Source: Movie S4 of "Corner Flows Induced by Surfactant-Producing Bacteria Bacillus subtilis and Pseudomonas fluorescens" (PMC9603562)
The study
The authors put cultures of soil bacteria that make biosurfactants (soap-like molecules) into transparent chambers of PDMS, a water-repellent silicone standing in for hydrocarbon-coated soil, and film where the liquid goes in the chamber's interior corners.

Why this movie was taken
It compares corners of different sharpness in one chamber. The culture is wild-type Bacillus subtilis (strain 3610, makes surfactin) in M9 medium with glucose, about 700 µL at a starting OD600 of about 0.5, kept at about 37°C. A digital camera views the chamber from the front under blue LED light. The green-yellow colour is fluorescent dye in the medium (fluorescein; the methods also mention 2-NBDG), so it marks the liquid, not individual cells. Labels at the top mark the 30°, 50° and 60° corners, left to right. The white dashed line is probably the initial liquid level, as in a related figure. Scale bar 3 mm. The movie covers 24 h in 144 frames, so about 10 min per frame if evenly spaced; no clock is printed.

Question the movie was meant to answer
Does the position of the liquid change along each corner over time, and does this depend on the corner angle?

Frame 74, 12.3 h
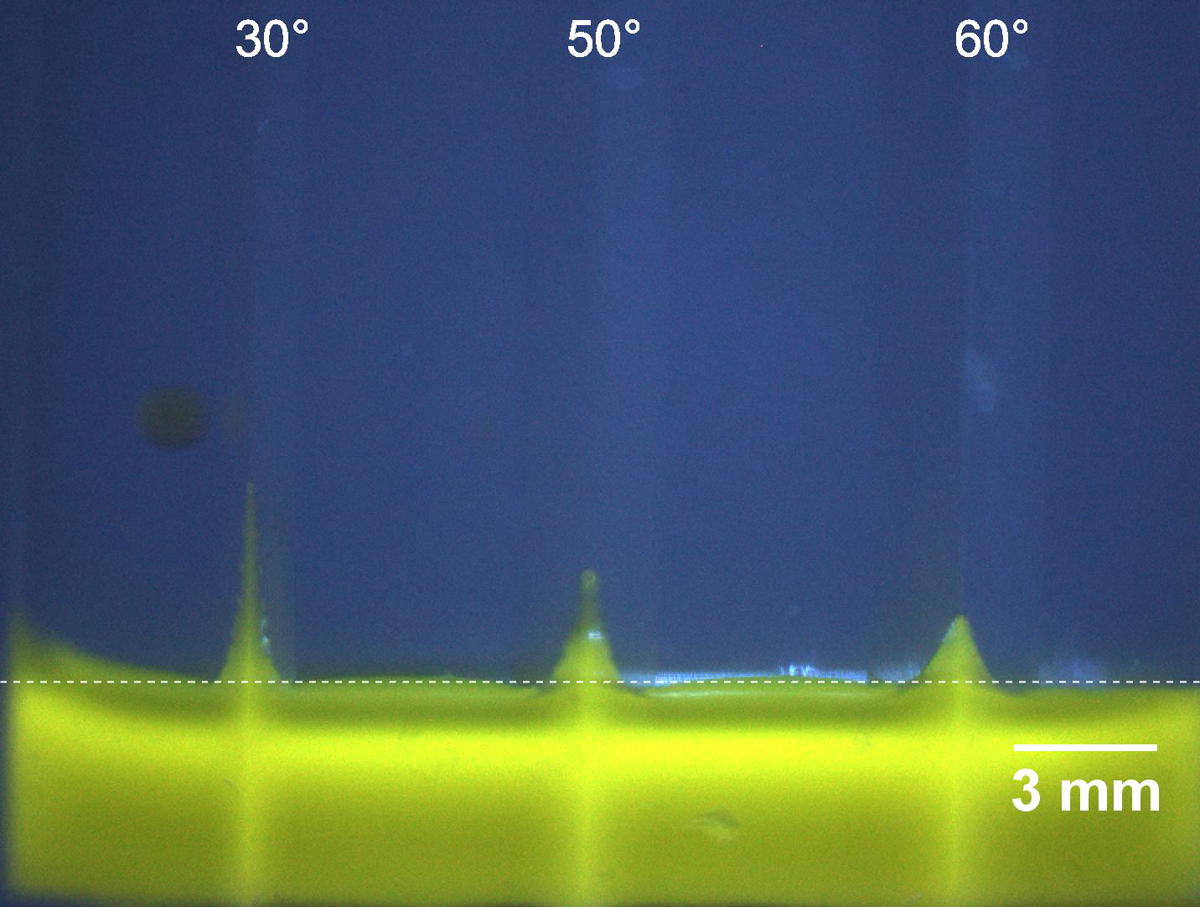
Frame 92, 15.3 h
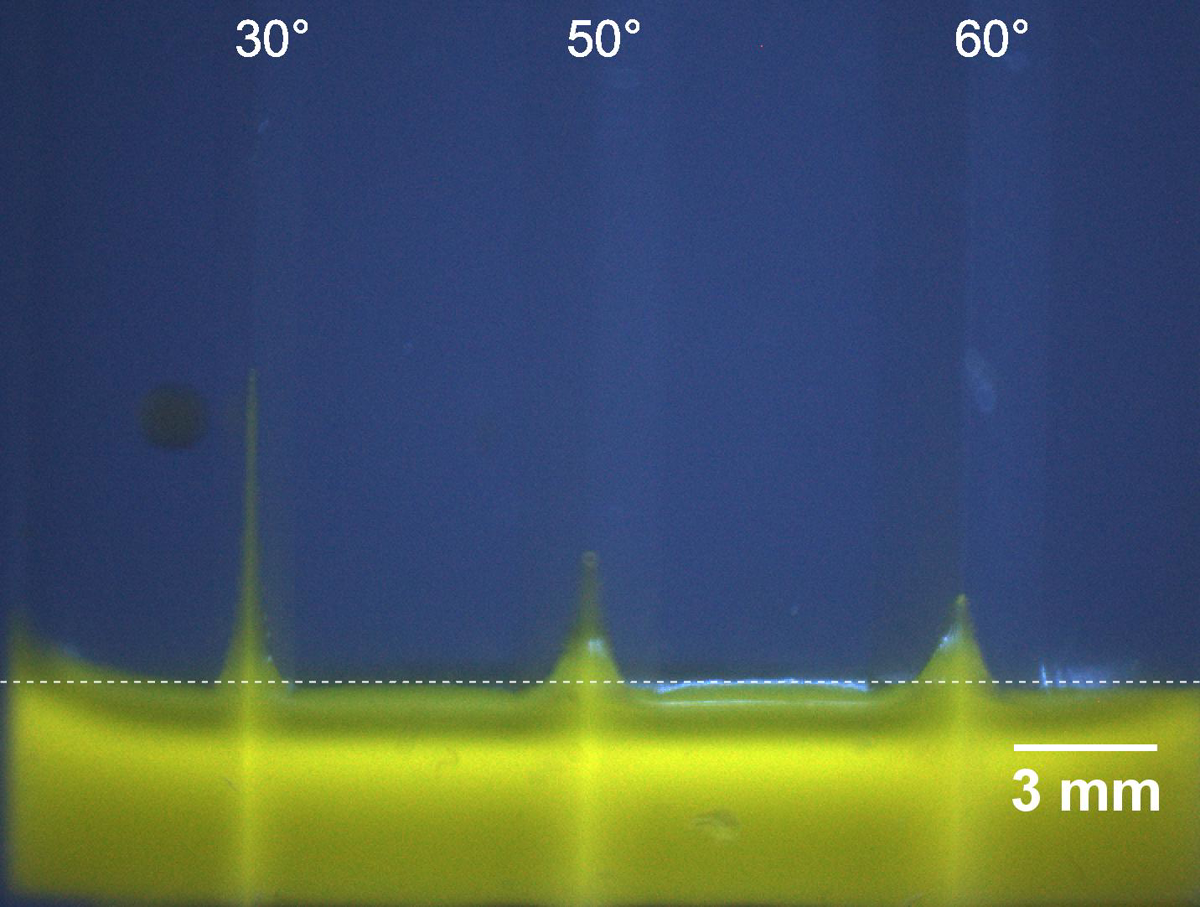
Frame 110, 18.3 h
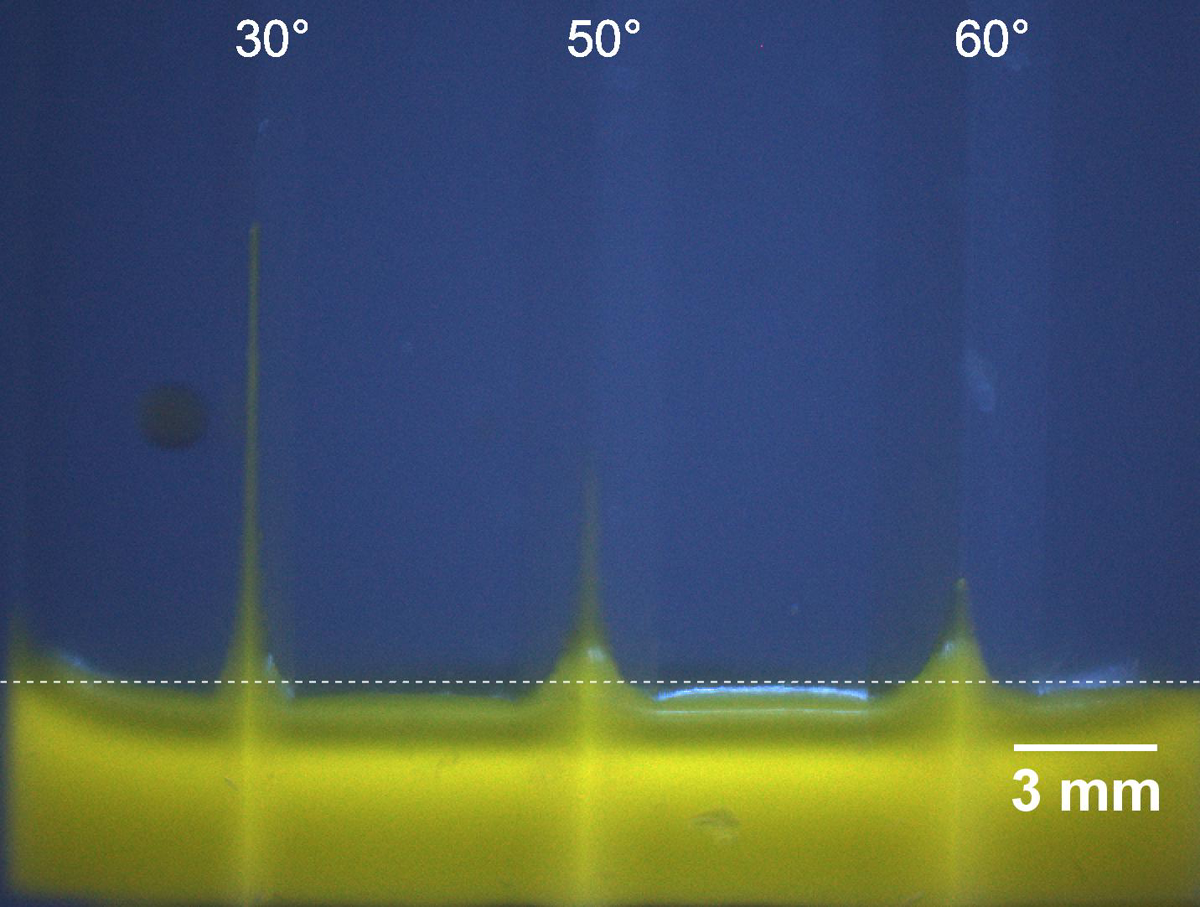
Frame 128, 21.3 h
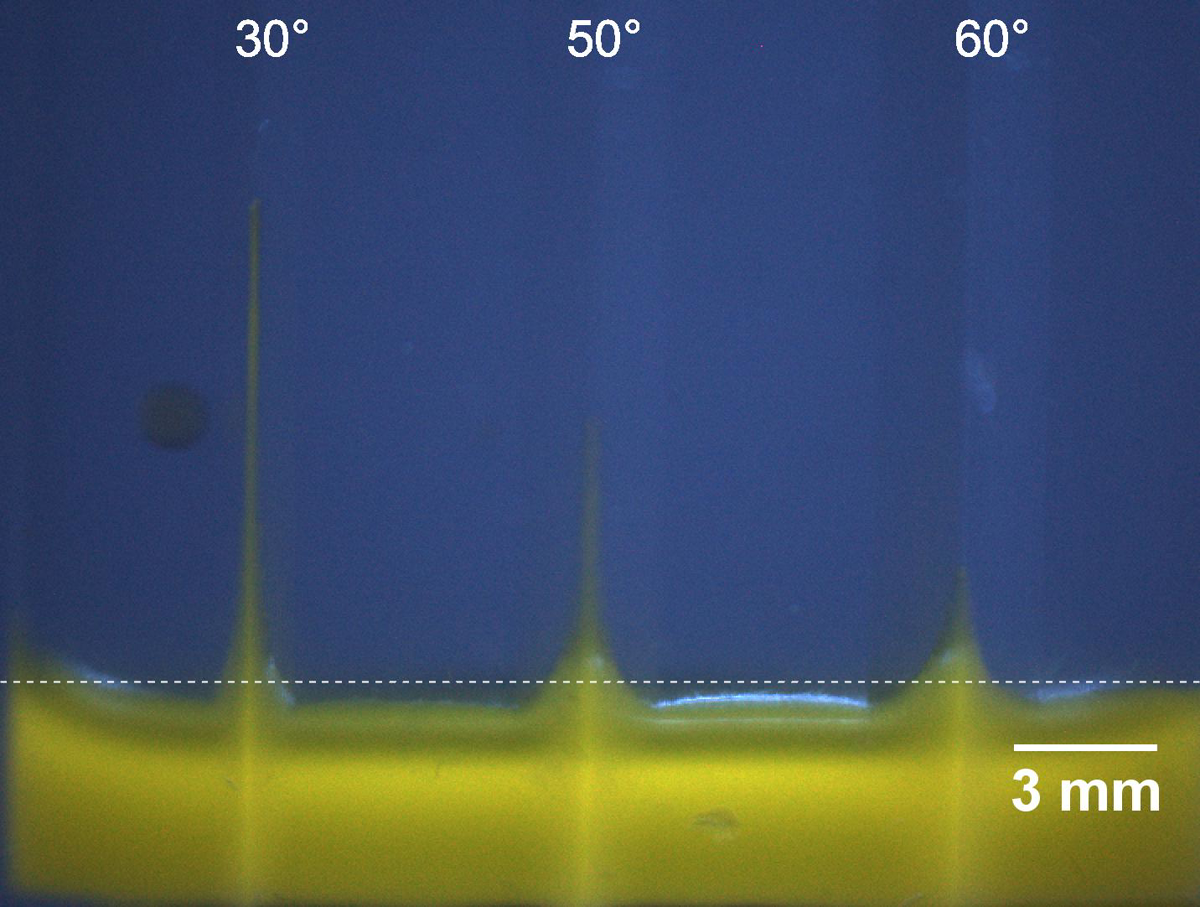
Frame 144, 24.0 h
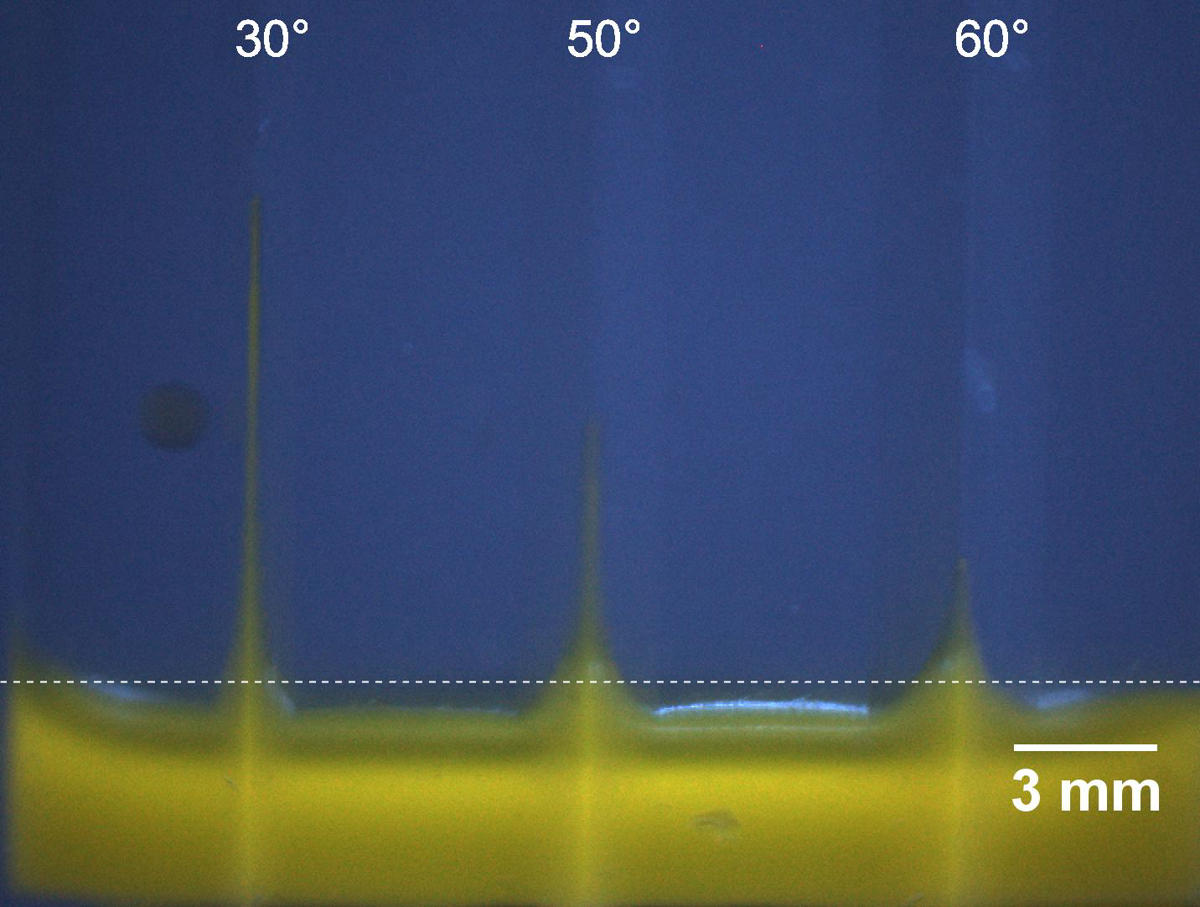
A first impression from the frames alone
One contact angle and one shared corner rounding may explain all three final heights, including the short 60° peak. Seen: by 24 h the 30°, 50° and 60° fronts stand about 10.2, 5.5 and 2.55 mm above the dashed line. Adding about 0.55 mm for the sunken liquid edge gives roughly 10.8, 6.1 and 3.1 mm. Two are nearly still and the 60° front still creeps up. Established: in a corner rounded to radius r, the thread can stand no higher than about (capillary length squared / r) × (cosθ − sinθ·tan(half-angle)). My calculation: the 30°/50° ratio gives a contact angle near 54°, which predicts about 3.5 mm at 60°, close to what is seen. With a capillary length near 2 mm (assumed), r is about 0.14 mm, plausible for a moulded corner. This challenges the notes' reading that 60° is a bounded meniscus above its threshold. It may instead be a true climb stopped by blunt geometry. If so, the halts need no change in surfactin output, and corner bluntness in soil would limit reach as much as wetting does. Three heights fitted with two unknowns is only a weak test.

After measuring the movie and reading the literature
Blunt-corner limit fits liquid heights only loosely
In one chamber the liquid ends high, middling and low in the 30°, 50° and 60° corners as first reported, but explaining all three with one contact angle and one corner rounding works only with an adjusted contact angle, and a fuller calculation using the paper's measured values predicts much lower heights.

The decisive tests cannot be run: nobody reports the radii of the 50° and 60° corners or the contact angle inside this chamber. The test I could run came out against a simple version of the claim.

What is seen, in one movie: as surfactin accumulates the culture wets the silicone and climbs. At 24 h the tips stand 10.3, 5.6 and 2.7 mm above the dashed line, as the reader said. In the last four hours the 50° tip is static on the wall, while 30° and 60° creep up. The pool sinks meanwhile, so 3 of 3 tips still gain height over it. A tip at a true capillary ceiling should follow the pool down; a static one suggests pinning, which is inference. Jumps of the 30° tip in Movie S2 agree.

For the reader: the rounded-corner formula with the paper's surface tension gives a radius near 0.117 mm, about 0.23 mm across the 30° tip, close to the paper's 225 µm and to the thread's 0.17-0.23 mm width. The implied angle, 52-55°, is a little below the measured 56-62°.

Against: the formula is an upper bound and linear in tan(half-angle), so the 60° "prediction" is an extrapolated line. When I let the surface find its own equilibrium at the published angle, tension and tip width, 3 of 3 heights are underpredicted, for example 3.2-4.8 mm at 30° against 11.9. A fit needs about 46° and r 0.08 mm. The 50° thread also looks 1.7-1.8 times wider than the 30° one, though blur or refraction may contribute. My model assumes slab dimensions and smooth walls; the real ones are stepped.

For 60°, a true climb is more likely than not, about 70%: a neck grows after about 15 h and the tip exceeds the modelled bounded meniscus. The S2 60° rise agrees at 4 of 4 thresholds; S1 straddles the prediction. The paper already describes a slight rise there.

Halting without a change in surfactin effect is untested: angle and tension flatten near 17 h, shortly before the fronts slow.

The main idea, bluntness limiting reach, is in the source abstract and Fig. 7 for 30°. Of other papers opened, PMC7665055 treats groove rise generally. Only an unproven three-angle fit is left. Readers should note that Fig. 6's proportions do not match Movie S4.

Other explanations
Not mutually exclusive. (1) Strictly one angle and one radius for 3 of 3 corners: about 12%. For: a numerical fit with r=0.08 mm and 45.5° gives 12.5/6.8/4.5 mm. Against: that angle is 10-16° below the measured one; at 56-62° no tested tip shape fits all three (near-sharp overshoots 30°, blunt undershoots all); apparent 50° thread 1.7-1.8 times wider than 30° (focus or refraction possible). (2) Different tip shapes per corner: about 35%. For: thread widths. Against: the 50° thread looks blunter yet that corner stands higher, not lower, than the measured-angle model. (3) 60° is only a bounded meniscus: about 30%. For: measured 60-62° puts 60° at threshold; the modelled bounded height is 2.5 mm (1.8-2.8 for slab 2-7 mm), and the model also underpredicts the others; reference-free 60-minus-90° tip difference in S1 is 0.83-1.83 mm at four thresholds, straddling the bounded prediction of 1.1 mm. Against: neck in Movie S4, 3.25-4.3 mm seen, and S2's difference of 1.45-2.51 mm exceeds 1.1 at 4 of 4 thresholds. (4) End of surfactin-driven wetting change sets the halt: about 30% as contributor. For: contact angle and surface tension flatten near 17 h, before the 30° and 50° fronts slow at about 17-19.5 h. Not separable here. (5) Evaporation balancing supply: possible, untested.

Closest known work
PMC9603562 (source, opened): same chambers, same idea that bluntness limits reach, and a slight rise at 60°; differs in a parallel-plate formula without the wedge angle, for 30° only. PMC7665055 (opened, passages): capillary rise in grooves from contact angle and shape, including triangular; no bacteria, no shared-rounding test. PMC9436964 (not opened; title and opening only): roughness and rise in micro-grooves. The Pseudomonas aeruginosa corner-flow paper cited by the source was not found in the search. Left over as new: only an unproven three-angle fit.

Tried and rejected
Tests the claim needs but which cannot be run here: sectioned radii of the 50° and 60° corners, in-chamber contact angle, altered radii, altered humidity. Test that came out against it: equilibrium surfaces at measured values. Weak test: the reader's formula is a straight line in tan(half-angle), so extrapolating 30° and 50° gives the same 60° value (3.47 against 3.1 mm; 4.77 against 4.35 with the lower baseline). The 60° prediction is within about 0.4 mm of the measurement, but its own error is ±0.32 mm for ±0.2 mm height error. Model limits: slab thickness, spacing and smooth walls are assumed; it gives 0.5-0.65 mm between the pool edges where about 1.1 mm is seen; it passed a flat-wall check (0.98 against 0.96 mm) and a mesh check. Early automatic tip rows are unreliable because of the bubble and background. Width-times-height (hyperbola) check: roughly constant at 30°, not at 50° or 60° (by hand); it neither supports nor decides, since FWHM is not the contact line. S1/S2 60° tips are threshold-dependent.

